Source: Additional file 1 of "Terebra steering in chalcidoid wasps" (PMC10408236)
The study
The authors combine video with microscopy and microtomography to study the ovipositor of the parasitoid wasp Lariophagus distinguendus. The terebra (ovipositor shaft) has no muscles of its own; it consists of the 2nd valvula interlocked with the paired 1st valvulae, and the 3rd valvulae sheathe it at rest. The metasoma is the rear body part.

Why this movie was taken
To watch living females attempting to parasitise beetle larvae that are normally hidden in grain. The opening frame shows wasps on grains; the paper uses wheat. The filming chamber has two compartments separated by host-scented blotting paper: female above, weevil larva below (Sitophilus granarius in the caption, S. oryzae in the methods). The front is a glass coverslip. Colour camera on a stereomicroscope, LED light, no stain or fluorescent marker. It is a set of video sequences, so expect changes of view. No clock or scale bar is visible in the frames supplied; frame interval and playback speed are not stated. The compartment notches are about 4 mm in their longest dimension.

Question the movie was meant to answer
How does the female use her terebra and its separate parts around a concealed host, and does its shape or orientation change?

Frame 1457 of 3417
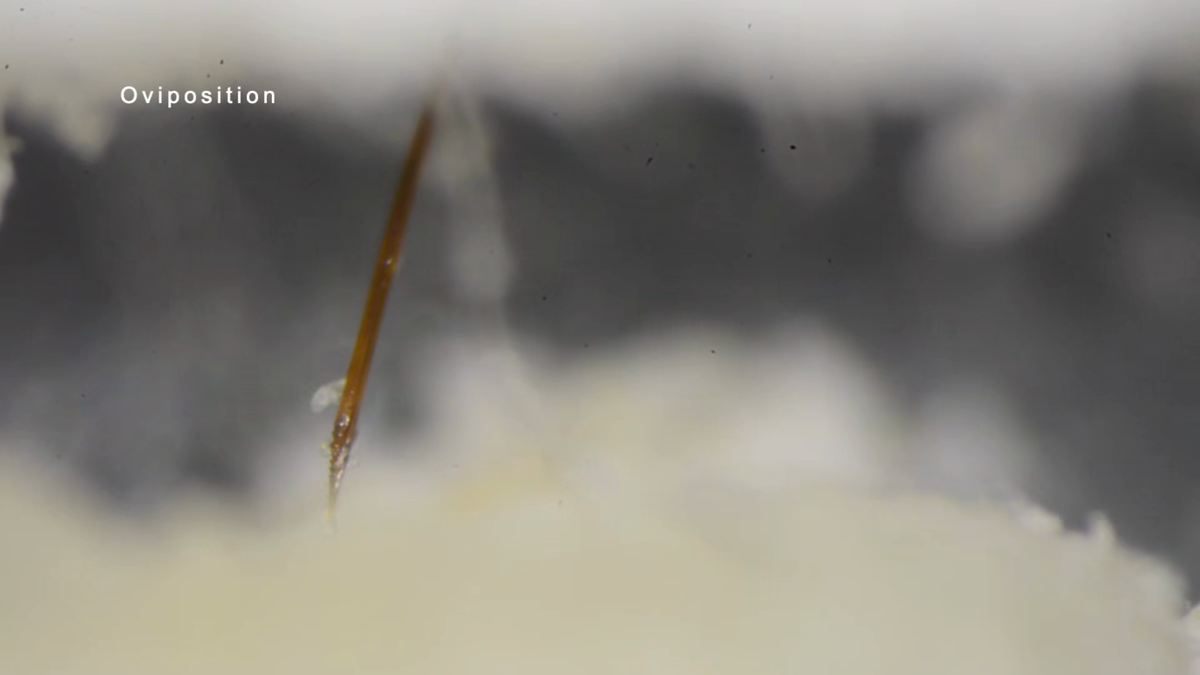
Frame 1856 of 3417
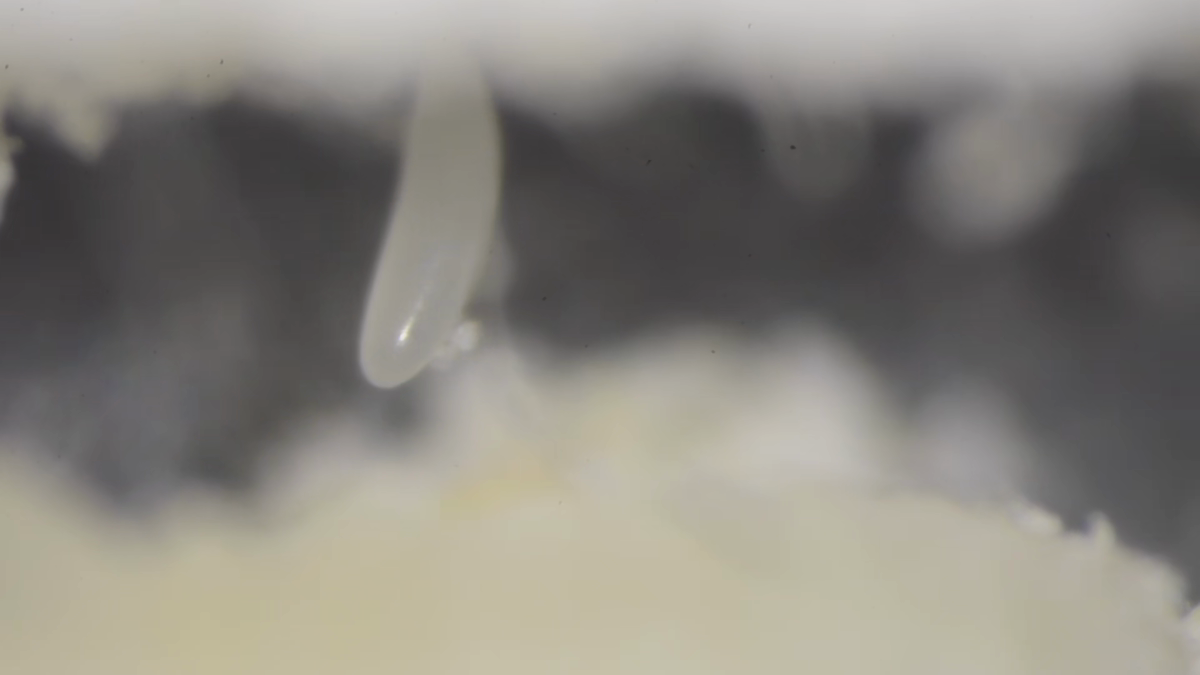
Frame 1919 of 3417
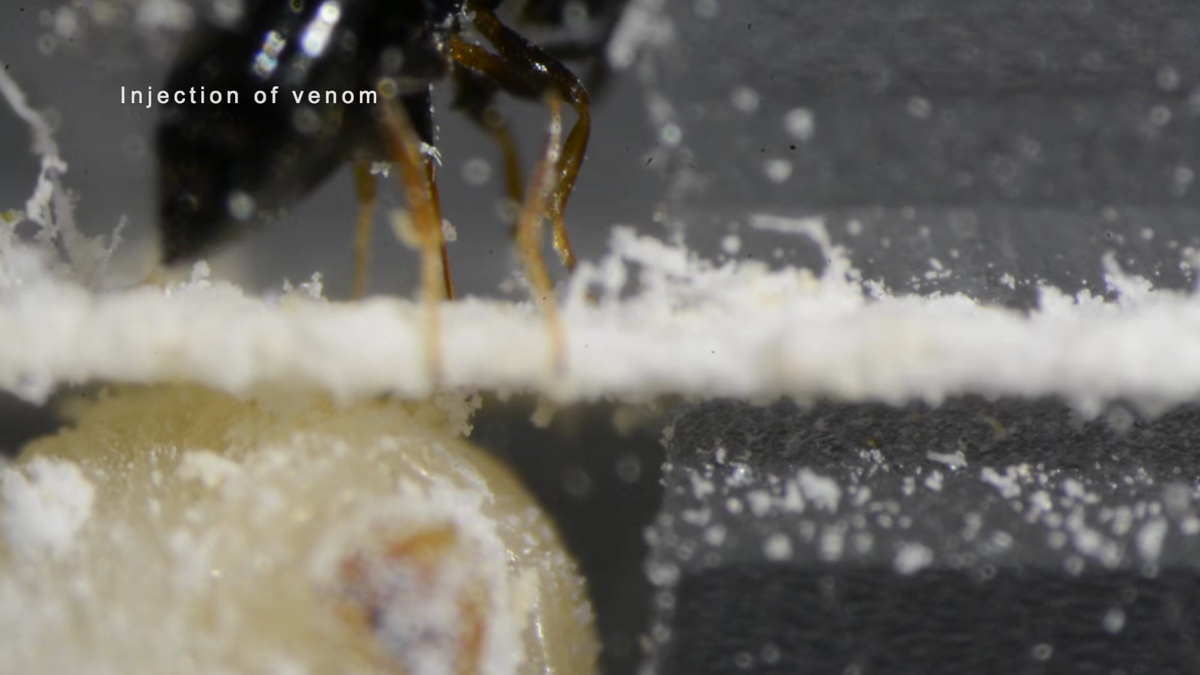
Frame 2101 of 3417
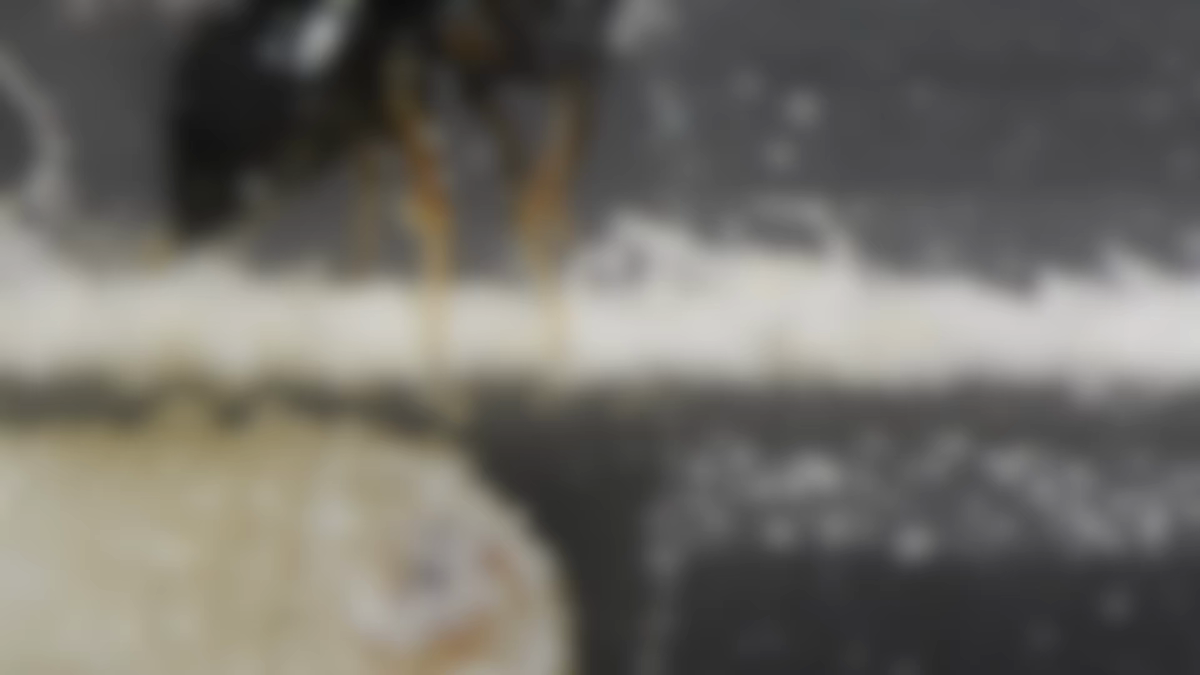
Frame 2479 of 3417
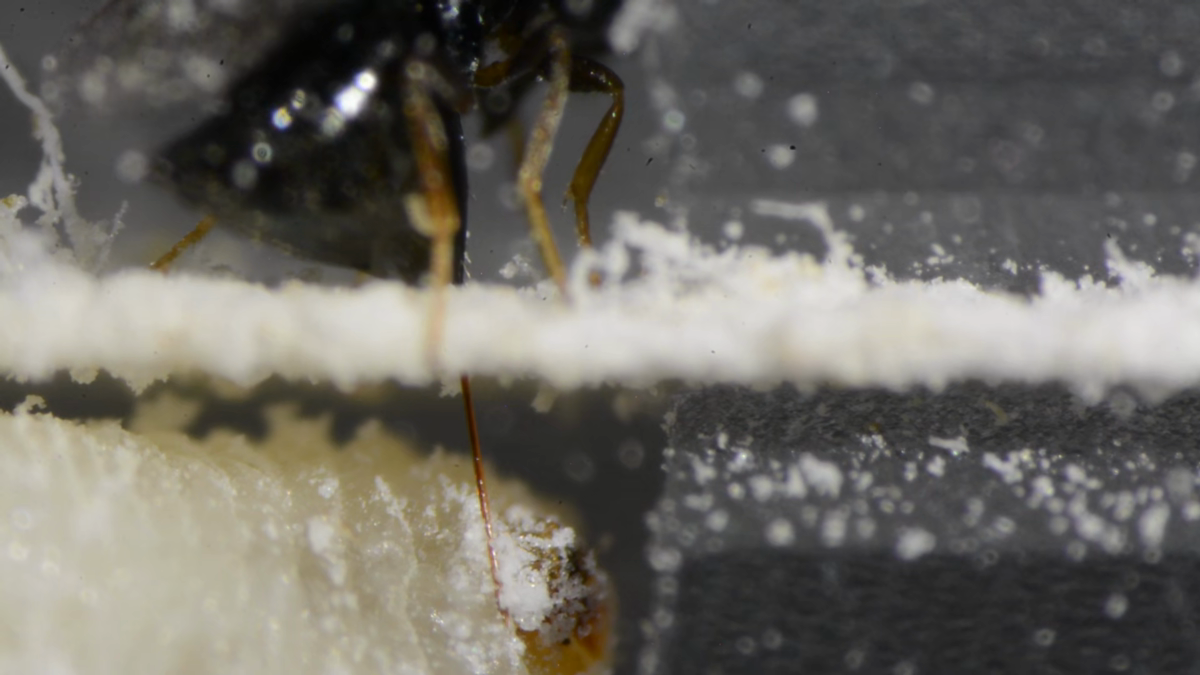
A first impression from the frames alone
Both eggs leave sideways above the tip, on the headward side of the shaft. Seen: at 1660 and 2831 the egg bulges from the shaft's side while the tip continues below it. Both lobes appear on the side facing the female's head. Inference: with the shaft swung down from rest, its original ventral face should point headward, and that is where the paired 1st valvulae lie, so the egg probably parts the 1st valvulae and not the terminal opening. Two events on the same side support a fixed exit site, though the shaft can rotate axially and the sample is small.

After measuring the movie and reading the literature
Wasp eggs squeeze out beside the ovipositor tip
In both filmed egg-layings the egg bulges out of the side of the wasp's egg-laying shaft, a little above its tip, then slides off the end as the shaft is pulled away; the paper already says this.

The test that would settle the mechanism, sectioning a shaft fixed during laying, cannot be run here, and only two layings were filmed.

A parasitoid wasp must pass an egg much wider than its needle-like shaft. The first reader saw both eggs leave from the side of the shaft above the tip, and inferred that they part the paired 1st valvulae.

The observation holds in 2 of 2 layings. In the first, a clear sliver stands out beside the shaft at frame 1585 and swells into a drop by 1609, with the toothed apex free below. In the second, a film and then a drop grow on the same image side from about 2761 to 2821. Change from a pre-egg frame is greater on that side: 7742 against 821 at 1609, and 860 against 187 at 2809. Early frames are less clean. At 1579 the only signal is on the wrong side, from debris, and in the second laying the lower edge is hidden by dust. In the first laying the bulge spans about 105-290 pixels above the tip, or 100-280 um with a scale chained from the 4 mm notch.

Two limits apply. The head is seen to the right just before the second laying, but is out of frame in the first, and its heading is carried over from earlier shots. Nor is the exit stationary: the attachment moves to the apex as the shaft is withdrawn, and the egg is released there.

The interpretation is supported by anatomy, not by the movie itself. Sections show a canal closed below by thin folds of the 1st valvulae, and apices locked together. The functional drawing puts the 1st valvulae headward during probing. An apical exit with the egg folded back is unlikely, because in the first laying the sliver begins well above the tip and grows downwards.

The source paper already reports all of this. It says the egg does not emerge at the very apex but is pushed out ventrally between the 1st valvulae, 100-200 um above it, cites both passages of this movie and labels the egg in Fig. 2p. A later paper on Microterys repeats the conclusion, and some ichneumonids guide eggs along parted lower valves. The other movies and figures show no further laying.

The finding is real and correctly read, but not new.

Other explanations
1. Egg leaves the true apex and is folded back beside the shaft: 2%. Against: at 1585 the sliver lies 161-234 px (about 155-225 um) above the tip and then extends downwards. In event 2 the lower edge is unresolved, so this test counts in 1 of 2 events.
2. Egg leaves between a 1st valvula and the 2nd valvula, or dorsally: 3%. For: axial rotation is possible and the slit is not resolved. Against: the olistheter locks these elements and the authors report a ventral exit.
3. Bulge is secretion or dust: under 1%. Against: it is continuous with the whole egg at 1759 and 2959.
4. Same side in both events is chance: two events cannot exclude it (one in two); anatomy predicts the side.

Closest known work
Nearest: PMC10408236 (source, opened): same events, same exit, same mechanism; nothing is left as new except a rough upper limit of the bulge (about 280 um against the stated 100-200 um), which is not a firm difference. PMC12376389 (Microterys flavus, opened): cites the source's conclusion that the egg is pressed out ventrally between the 1st valvulae proximal to the interlock; different family. PMC5873220 (spider-parasitising ichneumonids, opened): egg leaves mid-ventrally, slides along parted lower valves as rails and is placed as the ovipositor is drawn from under it; same kind of exit and sliding, different superfamily and exit further from the tip.

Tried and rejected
A pale blob near the tip at 2197-2257 was checked as a possible third egg; it is blurred and followed by flaky dust on the shaft at 2281, so it was not counted; if it were an egg, its exit was not seen. SIFT was unavailable; ORB failed for the 751-787 zoom; a first scale scan returned nothing and a lighter one succeeded. Lower bulge limits in event 2, and at 1627 in event 1, were rejected because dust, tip movement or the large egg contaminate them.

